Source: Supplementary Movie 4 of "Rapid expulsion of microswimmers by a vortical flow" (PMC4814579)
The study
The authors spin magnetic microparticles in drops of swimming Bacillus subtilis (strain 1085) and examine how the circular flow affects the position and orientation of the bacteria.

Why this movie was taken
It examines a dense suspension (about 10^10 cells per cm^3), in which bacteria swim collectively. Four permanently magnetized nickel particles, joined in a chain by magnetic attraction, are turned by a rotating magnetic field to make a bigger vortex than a single particle does. The chain is the dark row of four bodies near the centre. There is one greyscale panel and no fluorescent marker; whiter areas mean fewer bacteria. No clock or scale bar is visible in the frames supplied. The frame interval and the exact moment rotation starts are not stated; many stored frames are repeats.

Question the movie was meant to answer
Does the distribution of collectively swimming bacteria around the chain change during rotation, and if so, where and how quickly?

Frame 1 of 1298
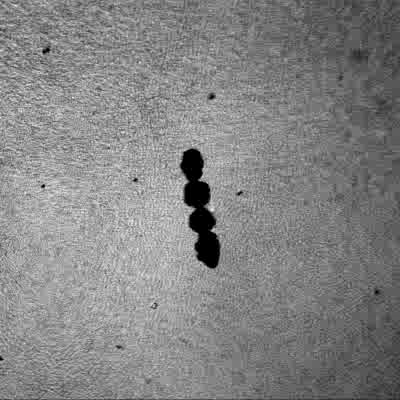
The system is a crowd of Bacillus subtilis, rod-shaped cells that swim by rotating a bundle of helical flagella. Each cell pushes fluid out behind and ahead and draws it in at its sides. At about 10^10 cells per cm^3, these flows and direct collisions couple neighbours, and in other dense suspensions of this species the cells move together in transient jets and swirls, at about 50-60 µm per second and correlated over about 45 µm, wider and faster than a lone swimmer (PMC6203773). The nickel chain is a passive stirrer: once the field turns it, it should impose a vortex whose shear rotates the rods while they keep swimming. The experiment asks whether that combination redistributes cells, or whether collective motion mixes them back too fast for a pattern to build.

For now the bacteria appear evenly spread. Their fine grain continues right up to all four particles, with no whiter, cell-poor halo and no dense ring around them. Toward the upper left the grain is drawn into short streaks, which could be locally aligned rods, though one-sided lighting can streak the grain in the same way and one still frame cannot show motion. The broad darkening toward one side is not centred on the chain and may be uneven lighting, so I would not read it as cell accumulation. This is the baseline for comparison; whether the chain is already turning cannot be judged yet.

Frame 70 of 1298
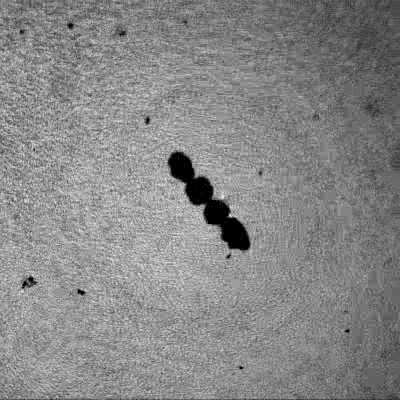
The bacteria were already swimming collectively before the chain turned. In the first frames, once a brief shift of the whole field is allowed for, neighbouring patches of cells drift together in different directions, their motion staying correlated over roughly two to three particle widths. The chain keeps its angle until about frame 13, begins to turn by frame 16 and is spinning within a few frames. It then returns to the same angle every six stored frames, probably one turn.

Small passive specks orbit counterclockwise, passing down the left side and rightward below the chain, so the suspension is now in a sustained vortex. Specks farther out sweep only a modest arc, as expected if flow weakens with distance. The bacterial grain runs slightly more along the circular flow on most sides of the chain than it did at rest, which may be rods turned by shear, though this contrast cannot resolve single cells. The upper-left streaks keep the direction they had at rest, across the flow, so they are probably a lighting effect. No whiter, cell-poor zone surrounds the chain: the flow has formed before any depletion, and swimming cells probably need longer to migrate across it.

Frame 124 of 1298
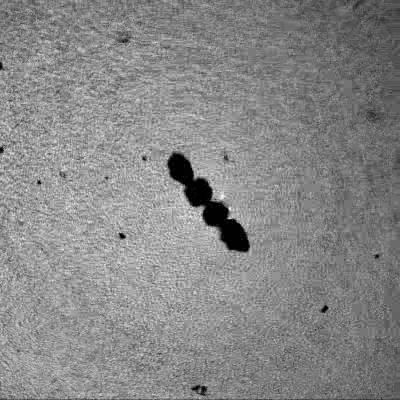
The vortex is now strongly sheared, but the bacteria still have not visibly left its core. The chain's two ends have repeatedly changed places, which supports continuous spinning. A speck close to the chain completed about one counterclockwise orbit between frames 76 and 121 while keeping its distance, whereas the clump farther out swept only about a sixth of a circle, so each layer of fluid slides past the slower layer outside it. That shear should turn the rods towards the circular flow. The grain does run slightly more along the flow, on most sides, than before the chain turned, though it cannot resolve individual cells.

The outer specks stay at nearly constant distances from the chain and the inner one shows no steady drift outward, so the flow itself is not obviously flinging material away. Any later depletion would therefore more likely need the bacteria's own swimming. The inner zone looks faintly smooth and pale, but little more than it flickers. Far from the chain the grain is carried round with the vortex, so any collective swimming that continues there cannot be told apart from it.

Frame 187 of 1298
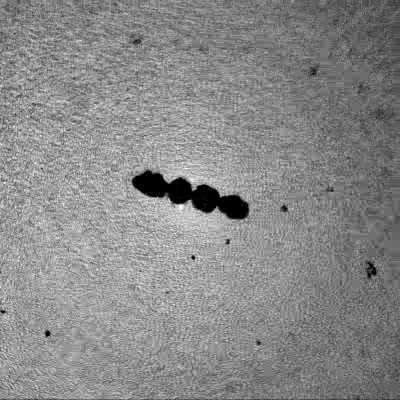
The bacteria may now be starting to thin out beside the chain, while the vortex that drives this has settled into a steady state. With the chain at matching angles, the suspension along the flanks of the middle particles is slightly paler at frame 187 than in the first turns, with most of that gain already present by about frame 145. This would be the first hint of a cell-poor core, though it is faint, has no sharp edge, and the brightest spots touching the particles may be optical.

The drifting clump swept about a fifth of a circle at a nearly constant distance from the chain, close to its earlier pace, so the flow carries passive matter around rather than outward. If cells are leaving, the likely cause is their own swimming: shear turns the rods toward the curved streamlines, and swimming straight ahead then takes them to wider orbits. No dense ring is visible outside, and beyond the chain's reach the suspension is unchanged.

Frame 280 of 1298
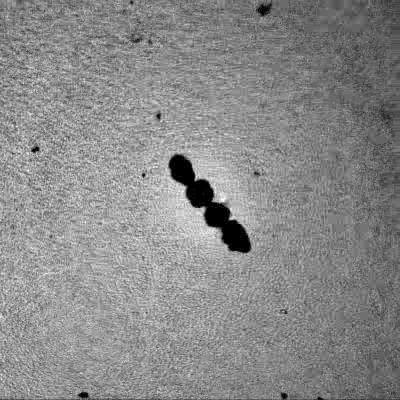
The bacteria are becoming scarcer in the vortex core, which confirms the earlier hint of depletion. With the chain at matching angles, the suspension along its flanks is paler and smoother at frame 280 than at 203, and at 265 than at 187. The pale patch appears on both flanks and fades gradually into normal grain, reaching half its depth a little over halfway out along the chain's reach. The brightest spot turns with the same side of the chain, so it is probably optical or attached to a particle, not a cell-free gap.

The large outer clump moved about a quarter-circle at nearly constant distance, again arguing against the flow throwing matter outward. Shear-turned rods swimming out of curved streamlines remain the likeliest cause, though stirring by the chain itself could contribute. The slow, soft-edged change suggests that bacteria swimming or mixed back in partly offset the loss. No dense ring is evident.

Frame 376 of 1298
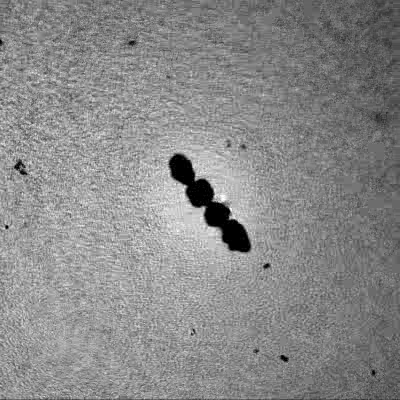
The bacteria are now depleting the vortex core more convincingly. With the chain at the same angle, the pale zone strengthens from frame 280 through 328 to 376, and frames 344 and 360 show it more clearly than 296 and 312. It now extends off both flanks and partly around the chain's ends, so it is becoming a rounded region centred on the rotation rather than a patch tied to one particle. Its edge stays gradual and some grain remains inside, so cells are fewer, not absent.

The outer clump swept about another quarter-circle at nearly the same distance, so the vortex is steady while the cell distribution keeps changing. That slow lag fits rods turned by shear and swimming outward a little on each circuit, though individual paths are unresolved. No dense ring appears; expelled cells are probably spread through the much larger surroundings by the vortex and by their own swimming. Mixing evidently has not cancelled the loss near the chain.

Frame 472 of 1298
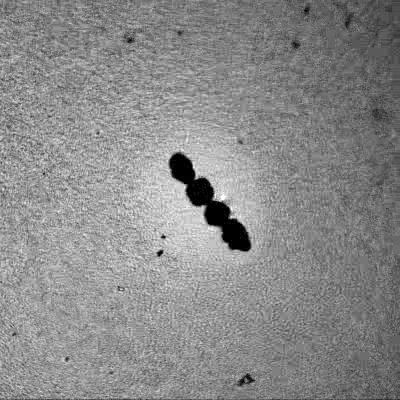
The bacteria have thinned further around the chain, and the loss now forms a rounded, cell-poor core. With the chain at the same angle, this pale zone strengthens from frame 376 through 424 to 472, and likewise from 392 to 456. It surrounds both flanks and ends, its faint edge reaching slightly beyond the circle the chain sweeps. The soft edge and remaining grain suggest a gradual density slope, probably because bacteria mixed back in partly offset those leaving.

Small passive specks still circle near the core's edge without being expelled, and the large clump swept nearly a third of a circle, ending slightly closer to the chain if anything. The flow therefore does not expel everything it carries, which favours swimming by shear-turned rods, although the core's match to the swept circle means direct stirring may contribute. No dense ring has formed.

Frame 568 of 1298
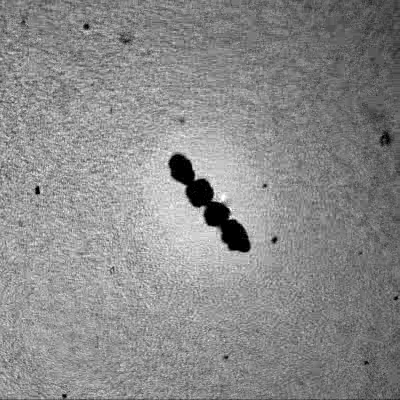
The bacteria are still leaving the vortex core, and the cell-poor region is now spreading past the circle the chain sweeps. With the chain at the same angle, the surroundings grow modestly paler and smoother from frame 472 through 520 to 568, with a smaller difference between 488 and 552. Growth beyond the chain's reach weakens direct stirring as the main cause and favours sheared rods swimming outward across the streamlines.

Small specks keep circling near the core's edge within a narrow band of distances, and the large clump swept just over a quarter-circle at an almost unchanged distance. The vortex is therefore steady, and passive matter shows no strong drift outward, though such debris may ride at a different depth from the cells.

The edge remains a soft slope without a dense ring. Random and collective swimming probably disperses the departing cells and returns some inward, slowing the loss without cancelling it.

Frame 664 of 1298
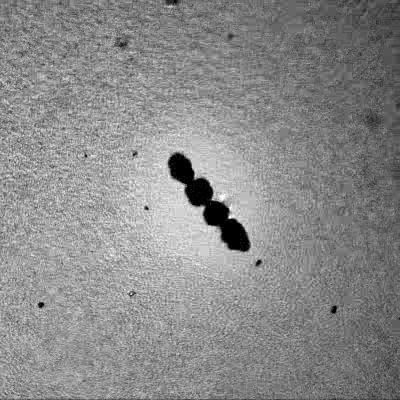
The bacteria are still draining from the vortex core, and its cell-poor area is steadily widening: the level where the deficit is half its full depth now lies just beyond the circle the chain sweeps. With the chain at the same angle, the pale, smooth zone grows from frame 568 through 616 to 664, and 648 shows it more clearly than 584. The soft slope suggests that cells swimming or mixed inward replace some of those leaving.

The three nearest specks keep circling at similar distances, and the innermost now lies inside the pale zone, near whose margin it travelled before. The core's boundary has therefore moved outward past passive matter that largely stayed put, which favours sheared rods swimming outward, although the specks may ride at another depth. The large clump swept just under a quarter-circle and moved only about a twentieth farther out before reaching the edge of view. Having edged inward earlier, it probably follows an off-centre orbit.

No dense ring bounds the core.

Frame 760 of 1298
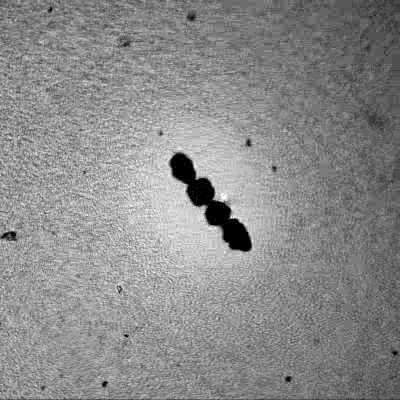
The bacteria are still leaving, but the loss has shifted to the margin of the cell-poor core. With the chain at the same angle, the middle is only slightly paler at frame 760 than at 664, while the rim keeps thinning: the half-depth edge moves from about 1.05 to 1.13 times the chain's reach, nearly as far as in the previous interval, and the grain there becomes smoother. The middle's slowdown therefore need not mean that returning cells balance those leaving; it more likely has few cells left to lose.

The vortex is not weakening. A clump travelling down the left side of the orbit from frame 680 sweeps about a fifth of a circle in nearly equal steps, at almost constant distance from the chain. Small specks also remain near the core rather than being expelled. An expanding edge fits rods that shear turns along the flow and that swim outward a little on each circuit, emptying wider rings only later. Its softness, without a dense ring, fits some return by mixing.

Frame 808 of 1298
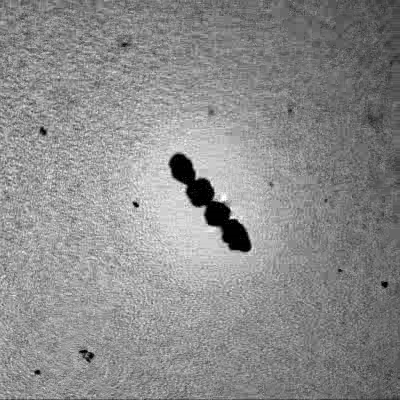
The bacteria are holding a cell-poor core around the chain, and its rim thins a little more. With the chain at the same angle, the pale zone at frame 808 looks slightly smoother and more distinct than at 760 and 784, and frames 792 and 800 look marginally clearer than 768 and 776. The middle no longer brightens measurably, while the half-depth edge creeps from about 1.13 to 1.15 times the chain's reach. This interval is only half the previous one, so the smaller gain is partly its shorter span.

The vortex has not weakened: the large clump sweeps a little more than a ninth of a circle, similar to its earlier pace, and ends marginally closer to the chain. The sparse core is therefore probably being actively maintained, with sheared rods swimming outward while random and collective swimming brings others back. The soft margin fits this two-way traffic, although individual cells are unresolved, and no dense ring has formed.

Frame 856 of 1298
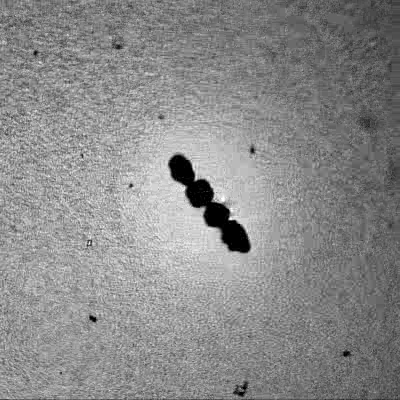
The bacteria are still leaving the vortex core faster than others return, mainly at its margin. With the chain at the same angle, the cell-poor zone is a little wider and smoother from frame 808 through 832 to 856, its half-depth edge moving from about 1.15 to 1.18 times the chain's reach, while the middle stays as pale as before.

A small speck just beyond the chain's reach, travelling through the pale zone, makes over one and a half orbits and ends no farther out than it began, while the large clump sweeps only about an eighth of a circle, ending slightly closer in. Strong shear therefore persists without sustained outward drift of passive matter, which still favours swimming by shear-turned rods. The specks' depth remains uncertain. The margin stays soft, without a dense ring, consistent with swimmers mixing back across it.

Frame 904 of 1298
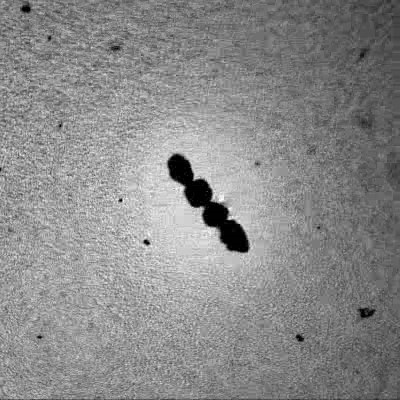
The bacteria keep the cell-poor core open, and any further loss over this short interval is close to the flicker. With the chain at the same angle, the pale zone at frame 904 is at best marginally smoother and broader than at 856 and 880, the faintest part of its edge moving out most, and frames 888 and 896 barely differ from 864 and 872.

A dark speck at the core's margin completes about one counterclockwise orbit between frames 872 and 904. It swings farther from the chain at the upper left, then returns almost to its starting point. Such a closed, off-centre path shows passive matter being carried around without net expulsion, which again favours swimming by shear-turned rods. The large clump sweeps an eighth of a circle while one slightly nearer sweeps over a fifth, so shear persists well outside the core, though different depths could exaggerate this contrast.

The soft margin is consistent with some swimmers mixing back inward, and no dense ring has formed.

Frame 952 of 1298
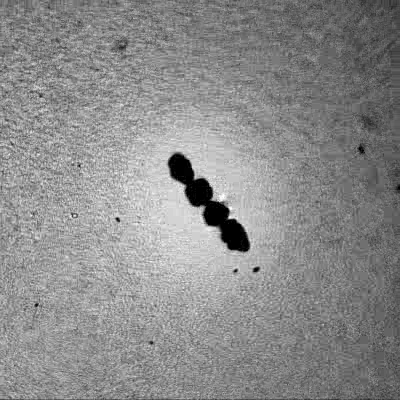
The bacteria are still thinning at the rim of the cell-poor core. With the chain at the same angle, the pale, smooth zone at frame 952 is slightly broader than at 904 and 928, its half-depth edge moving from about 1.20 to 1.23 times the chain's reach, although frames 936 and 944 barely differ by eye from 912 and 920. The middle hardly changes, so the loss now comes from cells farther out, as expected if rods in wider, more slowly sheared rings take longer to leave.

The passive specks give a mixed picture. The dark one near the core's margin probably completes a counterclockwise orbit and continues below the chain, but at matching points it lies roughly a tenth to a quarter farther out. A neighbour also completes an orbit and returns to nearly its starting distance, and both outer clumps hold theirs. One speck could be displaced by swimming bacteria or local flow, but a weak outward transport by the vortex itself is not excluded. Shear-turned rods swimming outward remain the likeliest cause.

The soft margin fits swimmers still mixing inward.

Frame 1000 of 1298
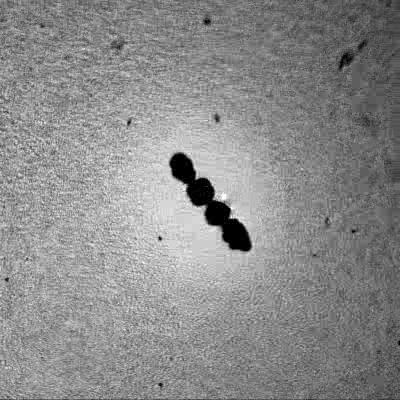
The bacteria keep the core thinly populated, with no clear further net loss over this interval. With the chain at the same angle, the pale, smooth zone at frame 1000 differs from 952 and 976 by no more than the flicker, and the other chain angle shows the same at 960 and 992. The middle probably has few cells left to lose, and losses at the rim are now slow enough to need a longer span to detect.

Shear remains strong enough to turn the rods: two specks start almost side by side below the chain, then the inner probably makes about one and three-quarter counterclockwise orbits while its neighbour makes nearly one and a half. Both swing wide at the upper left, but pass below the chain again no farther out than they began, so the outward shift of one speck did not continue and an off-centre orbit probably explains part of it. This again favours outward swimming by sheared rods over expulsion by the flow. The soft margin still fits swimmers mixing back in, and no dense ring appears.

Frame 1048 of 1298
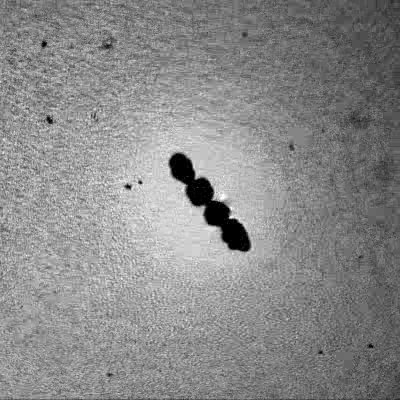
The bacteria are holding the cell-poor core with no change in paleness large enough to see over this interval. With the chain at the same angle, the pale zone at frames 1000, 1024 and 1048 differs by no more than the flicker, as it does at 1008, 1016, 1032 and 1040. The grain at its rim is still becoming slightly finer, so a slow loss there probably continues.

The vortex has not weakened. Three specks orbiting counterclockwise at successively greater distances complete about one and seven-eighths, one and a fifth, and three-quarters of a turn, if I have followed them correctly between samples. Each layer thus still slides past the next, enough to keep turning the rods. The middle speck returns to the left flank distinctly closer to the chain than on its previous pass, the opposite of expulsion. Passive specks therefore wander both ways, probably jostled by swimmers and local flow, whereas the bacterial deficit persists, which favours directed swimming by sheared rods. The margin remains soft.

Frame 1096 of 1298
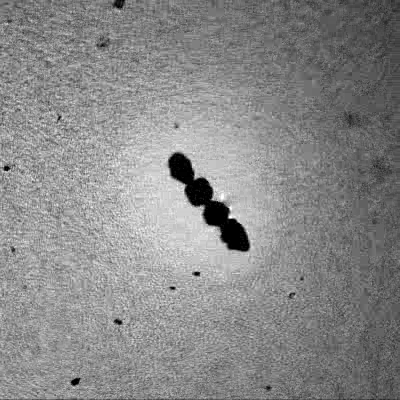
The bacteria keep the core sparse, with any further net loss over this interval too small to separate from the flicker. At the same chain angle, the pale zone looks perhaps slightly smoother below the chain at frame 1096 than at 1048 and 1072, and 1080 and 1088 differ as little from 1056 and 1064.

The passive specks suggest why the core now widens so slowly. Near its margin, one speck makes nearly one and seven-eighths turns and another about one and a quarter, both on closed, off-centre paths without outward drift. A speck roughly twice as far out makes under a quarter-turn, and a more distant one only about a tenth. Flow this steep near the chain should turn rods quickly. Farther out, where shear is probably weaker, random and collective swimming may reorient them before they drift far outward, so cells spread and some return. Unknown speck depths limit this comparison. The soft margin persists, without a dense ring.

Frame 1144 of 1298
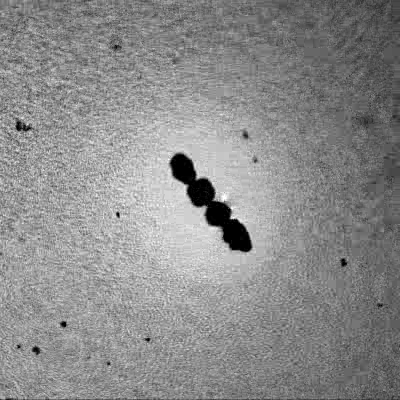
The bacteria are still being lost from the rim of the core. By eye the pale zone looks much the same at matching chain angles in frames 1096, 1120 and 1144, but averaged over many turns the rim is paler and its half-depth edge has moved from about 1.26 to 1.28 times the chain's reach. The middle stays level, so the core is spreading rather than deepening, and departures at the margin still exceed returns.

The vortex remains steep enough to keep turning rods. If I have followed them correctly, three specks near the core's margin make about 1.8, 1.45 and 0.85 counterclockwise turns, while one farther out makes just over a quarter. The slowest of the three swings wide at the upper left, then comes back in along the left flank. The quarter-turn speck holds its distance, and the large clump sweeps an eighth of a circle and ends slightly closer in. Passive matter thus still shows no sustained expulsion, favouring outward swimming by sheared rods. The soft margin, without a dense ring, fits swimmers spreading outward and partly mixing back.

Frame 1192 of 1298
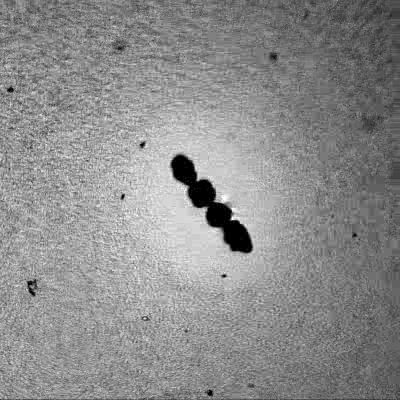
The bacteria keep the core sparse, and its rim probably thins slightly further. At matching chain angles, the pale zone at frames 1144, 1168 and 1192 differs by little more than the flicker, as it does at 1152, 1160, 1176 and 1184, but averaged over many turns the rim is marginally paler and its grain finer.

The vortex stays steep enough to keep turning rods. If I have followed them correctly, three specks near the core's margin make about 1.65, 1.2 and just under one counterclockwise turn, two farther out make just over a quarter, and the large clump makes an eighth. The middle speck passes the upper left distinctly closer in than on its previous lap, and the slowest returns to the left flank slightly closer too. One outer speck ends about a tenth farther out, but its companion holds its distance. Passive matter still shows no consistent expulsion over these laps, which favours outward swimming by sheared rods.

The level middle probably means that few cells are left to lose there. The grain remaining inside could be returning swimmers, poor swimmers, or cells at depths where the vortex is weaker; unlabelled cells cannot distinguish these.

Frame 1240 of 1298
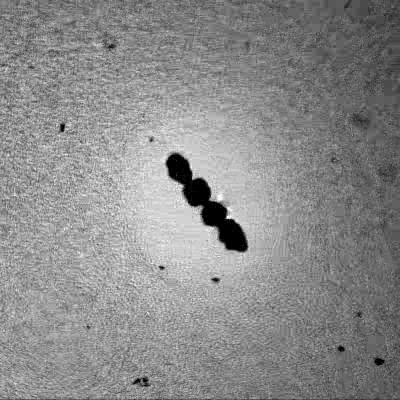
The bacteria keep the cell-poor core open, and its rim may still be creeping outward. With the chain at the same angle, the pale zone at frame 1240 is at most marginally broader than at 1192 and 1216, and the other angle shows no difference beyond the flicker from 1200 and 1208 through 1224 and 1232. The step is small by itself but has the same direction as the preceding ones, while the middle stays level.

The shear thought to turn the rods shows directly near the core's margin: one speck begins behind its neighbour, catches it by about frame 1216 while travelling slightly closer to the chain, then pulls ahead. If followed correctly, these make about 1.4 and 1.2 counterclockwise turns, and a third makes nearly 1.6. A speck farther out sweeps just over a third of a circle, another about a quarter, and the large clump an eighth, at nearly constant distances.

Passive matter again shows no net expulsion over this interval, favouring outward swimming by sheared rods, probably partly offset by cells mixing back across the soft margin. No dense ring has formed.

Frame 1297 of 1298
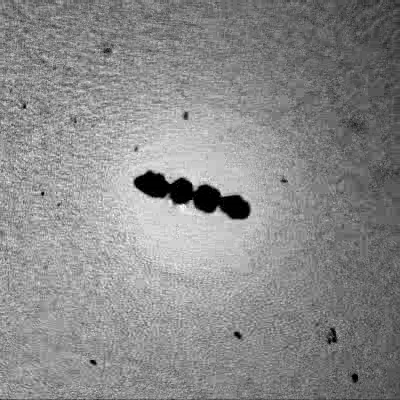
The bacteria keep the core sparse to the end, and its rim is still widening slowly. At matching chain angles, frames 1249, 1278 and 1297 look alike by eye, but averaged over many turns the half-depth edge now lies about a third beyond the chain's reach, and the grain there is finer than before.

The vortex still runs. The large clump sweeps about a sixth of a circle in this slightly longer interval at almost constant distance, while a nearer speck sweeps over a third and ends no farther out.

Across the movie, the distribution did change. The flow formed first, depletion was hinted at by about frame 187 and clear by 280-376, and the core spread past the swept circle by about 568-664. The middle levelled off after about 760, probably because few cells remained, but the rim kept thinning, ever more slowly, with no true plateau. Collective swimming therefore did not erase the deficit, though mixing probably softens its edge. Specks near the chain crept outward by only about a seventh while the edge of the core more than doubled its distance, so outward swimming by shear-turned rods fits best, with a minor push from the flow possible. In the study's companion movie, killed bacteria around a single rotating particle stay evenly spread, which supports this, though that suspension looks sparser and the stirrer differs. This view cannot exclude cells moving to another depth.

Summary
*Bacillus subtilis* rods swim by rotating flagellar bundles, and at this density their flows and collisions couple them into collective motion, visible as patches drifting together before the chain turned. The cells began evenly spread up to the nickel chain (frame 1). The chain started turning at about frames 13-16 and drove a counterclockwise vortex, with inner layers circling much faster than outer ones. Bacteria thinned later: faintly beside the chain by 187, clearly by 280, and as a rounded, cell-poor core by 472. The core's half-depth edge crossed the chain's swept circle between 568 and 664. Its middle nearly levelled off after about 760, but its rim kept thinning to the end, ever more slowly, reaching about a third beyond the chain's reach.

Shear probably turns the rods toward the curved flow, so swimming straight ahead carries them to wider orbits, while random and collective swimming brings some back and softens the edge. The level middle probably has few cells left to lose, so it does not by itself show a balance of traffic. Individual cells were not resolved, so this mechanism is inferred.

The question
Yes, the distribution changes: bacteria become scarcer in a rounded zone centred on the chain, extending beyond its reach. Frames 376, 808 and 1048 show this at the same chain angle, against the even baseline at frame 1. Depletion lags the flow. Within the chain's reach half the final change is present by about frame 320; just outside, only by about 640, and it is still growing at the end.

The chain returns to the same angle every six stored frames. If that is one turn at the stated 5 Hz, thirty frames last a second: half the inner loss takes about 10 seconds, half the outer about 21, and the movie lasts about 43. This timing is inferred, not read from a clock. Brightness gives relative scarcity, not cell counts. Where the missing cells go is unanswered: no dense ring appears, only a slight, broad darkening toward the edge of view that could be lighting, and cells could have changed depth.

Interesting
First, passive specks near the chain crept outward by only about a seventh, while the core's edge more than doubled its distance from about frame 280 onward. This suggests that cells leave mainly by swimming, with perhaps a weak push from the flow. The companion movie with killed cells shows no pale zone around a single rotating particle, which supports this. I am moderately sure; speck depths are unknown, and that control uses a different stirrer and an apparently sparser suspension. Killed or flagella-less cells at this density, stirred by the same chain, would settle it.

Second, the core spreads long after its middle levels off. Elsewhere, shear has been reported to gather swimmers in high-shear regions (PMC6470179), the opposite of this fast-sheared core, so the curvature of the flow probably matters. I am fairly sure of the pattern, unsure of its cause. Sparse fluorescent labelling with tracking through depth would show the paths, and stopping the chain would show how fast swimmers refill the core.

Third, whether collective swimming survives inside the vortex is unresolved. Patches move together before rotation, but afterwards the grain far from the chain is carried round with the flow, and the streaks at the upper left keep their original direction, so they probably reflect lighting. Velocity mapping at a faster frame rate, several densities and several rotation rates would show where imposed flow overrides collective motion.

